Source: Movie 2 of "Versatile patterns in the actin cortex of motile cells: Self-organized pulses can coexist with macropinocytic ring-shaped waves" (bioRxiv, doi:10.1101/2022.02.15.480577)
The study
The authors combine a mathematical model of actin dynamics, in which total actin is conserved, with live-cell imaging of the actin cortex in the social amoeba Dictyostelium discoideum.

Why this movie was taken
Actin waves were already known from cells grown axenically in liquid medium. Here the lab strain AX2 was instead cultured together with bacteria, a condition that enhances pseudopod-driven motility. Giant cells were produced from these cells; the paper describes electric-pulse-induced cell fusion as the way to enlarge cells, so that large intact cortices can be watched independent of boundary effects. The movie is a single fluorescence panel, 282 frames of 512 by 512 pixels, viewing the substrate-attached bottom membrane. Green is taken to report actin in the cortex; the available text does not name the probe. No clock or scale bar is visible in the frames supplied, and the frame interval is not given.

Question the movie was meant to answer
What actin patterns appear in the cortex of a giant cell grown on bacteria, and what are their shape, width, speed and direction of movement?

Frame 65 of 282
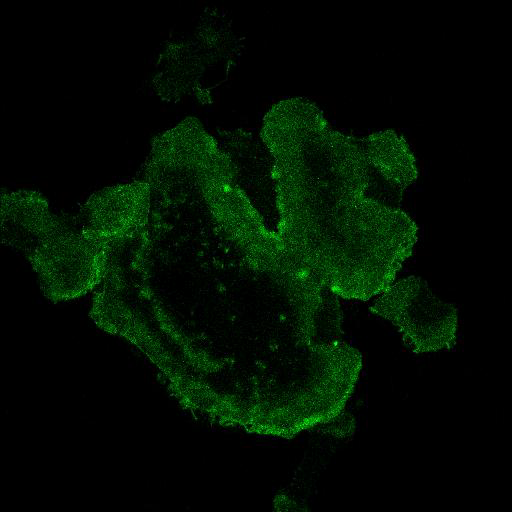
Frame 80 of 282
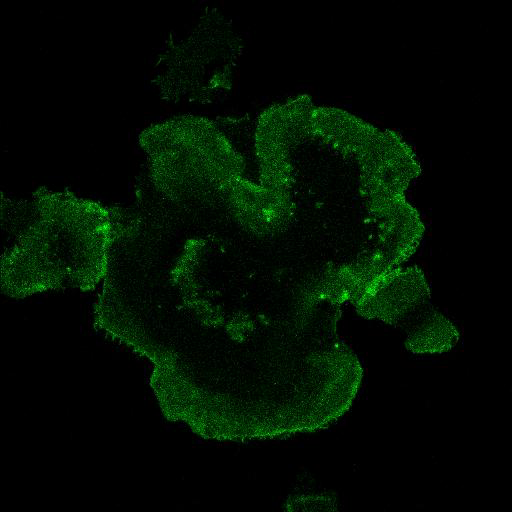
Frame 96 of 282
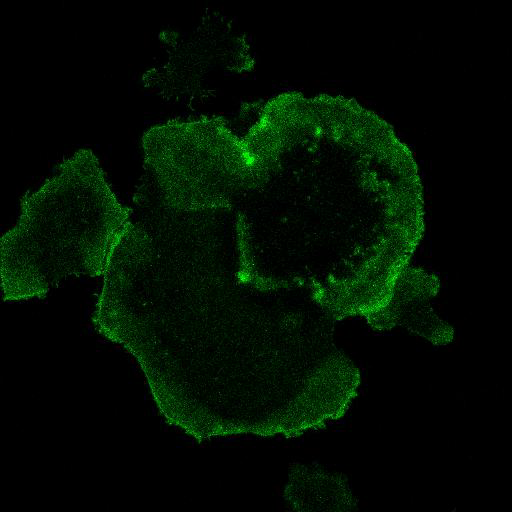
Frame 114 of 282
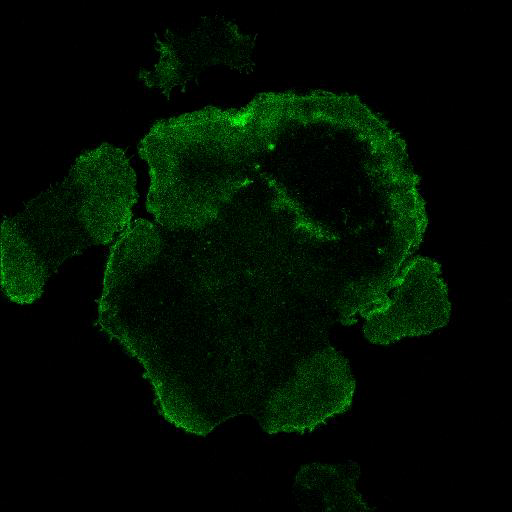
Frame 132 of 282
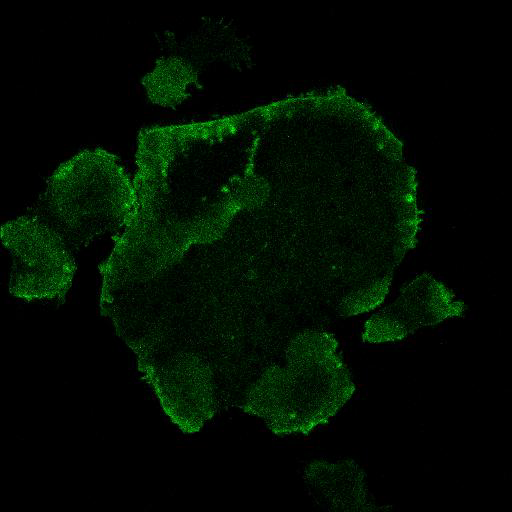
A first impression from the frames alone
Thin actin waves run into the most actin-depleted cortex, not resting cortex, and faint even cortex appears behind them. Seen: the cortex has three levels, broad bright zones, near-black cores and a faint even state. Broad fronts enter faint cortex. Thin bands enter near-black cortex, and the faint level appears behind them, sometimes after a short dark lag. Established: an ordinary excitable pulse avoids refractory medium and leaves refractory medium behind. Inference: the order is reversed here. The thin band may mark or trigger the return from an over-inhibited state to rest, may be a second excitable mode permitted only inside cleared cores, or may be a front of membrane settling back onto the substrate.

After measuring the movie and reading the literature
Thin actin bands mark emptied cortex returning to rest
In two giant amoebae grown on bacteria, thin actin bands swept into patches of cortex that a broad actin wave had just emptied, and in all 12 sweeps measured the cortex settled at its ordinary resting level afterwards, so the two sides of a band were not the same resting state.

What the dark cortex is made of, and whether its membrane stays on the glass, cannot be tested: only Lifeact was imaged. What follows concerns two giant cells.

A broad actin wave spreads over the attached membrane and leaves a nearly black core, which a thin band then crosses. The first reader proposed that the band runs into emptied cortex and leaves ordinary faint cortex behind. The pixels bear this out. Cortex outside the bright zones has two levels, about 6 and 15. Grouping short bright episodes that start dark, without looking at their outcome, gives three sweeps in this movie and nine in Movie 3. In 12 of 12 the cortex later settles higher, from 4.5-7.7 to 16.3-20.5. That is close to the level before any wave. Broad waves instead start from faint cortex. The normal-sized cell of Movie 1 shows neither core nor band.

Several measurements limit this. Soon after the band, 12% and 8% of pixels are still dark; early in the first sweep this lag lasts about ten frames and later vanishes. Some dark cortex recovers with no actin peak. Small groups of sharp episodes start from faint cortex, mostly in Movie 3, and not all were explained. Arrival time correlates with when cortex went dark, although a straight moving front fits better in 12 of 12 sweeps. My earlier matched-age comparison was partly circular and is not used as proof.

The most telling sequence is in Movie 3: half a band breaks into dots, yet the black-to-faint border keeps advancing with the intact half. I infer that the band usually decorates a moving border at which the resting state takes back emptied cortex, and is not its necessary cause. Lifting of the membrane, or a weak second excitable pulse, remains possible.

Gerisch and colleagues described the nearest case in 2011: an actin-emptied centre, then PTEN-rich membrane entering from the edge. What is left as new is the sharp band at that return, the measured levels, the changing lag and the border that outlives its band.

The source paper calls the bands genuine excitable solitary waves and does not discuss unequal sides, though its Fig. 3a kymograph shows them. Its Fig. 3b profile is nearly level on both sides, which counts against a constant asymmetry and fits the lag stage. The next test is to image PIP3 or PTEN with a membrane marker during a sweep, looking for a lipid step where the band has dropped out.

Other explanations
1. Membrane lift and re-landing, or changed cytosolic signal in the optical slice (0.15). For: one confocal Lifeact channel; dark organelle-like holes in faint cortex suggest part of that signal is cytosolic. Against: actin puncta remain visible in the cores; post-band level matches pre-wave cortex. Not excluded.
2. A second excitable pulse permitted in cleared cores, itself resetting the cortex (0.12). For: narrow stable shape, mutual annihilation (paper), lag behind young bands. Against: peak-free recovery in step with a band. A band too weak to detect is not excluded.
3. Recovery a set time after the broad wave, giving an apparent (phase) wave (0.08). For: onset-exit correlation 0.85-0.87. Against: plane beats onset in 12 of 12 sweeps; dark durations 11-46 frames (5-95%, sweep A).
4. Ordinary pulse on one uniform resting state (0.04). Against: unequal settled levels in 12 of 12. For: Fig. 3b looks level on both sides.
5. Display, bleaching or splice artefact (0.01).

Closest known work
Nearest: PMC3199247 (Gerisch 2011, opened). Same: actin-emptied centre at maximal wave expansion, then return of the external state from the edge. Left as new: a sharp, thin actin band at that return in giant bacteria-grown cells; measured levels before and after; changing lag; border continuing where the band fails.
PMC2851664 (opened): waves as reversible borders between inner and external areas; its inner area is actin-dense, unlike these cores.
PMC6413885 (Miao 2019, opened): giant-cell waves with a refractory zone and punctate trailing actin; the passages returned describe no band entering the emptied zone.
PMC8942472 (opened): giant-cell waves, refractory behaviour; no such band in passages returned.
PMC7616836 (opened): cup model; membrane delamination bears only on the lift rival.
Gerhardt 2014 was sought by title, did not appear, and is unchecked.

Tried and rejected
The matched-frame-and-age comparison (behind 17.9 v ahead 5.0, sweep A) is withdrawn as proof: 'ahead' pixels were still dark by definition and 'behind' pixels had been selected for ending faint, so 100% is built in. It shows only that dark and recovered pixels of equal age coexist. Replaced by the outcome-blind sweep test.
Among classified exits from dark with a band (same-detector), band->faint was 2605, band->dark 244, band->bright 60 in main; 2076, 105, 92 in Movie 3.
Band as necessary trigger: not supported, because of no-band exits. Loose no-band count (2330) mixes in shallow and rim recoveries.
'Bands never enter faint cortex' is not claimed.
Sampled pixels are not independent: 12 sweeps, 2 cells.

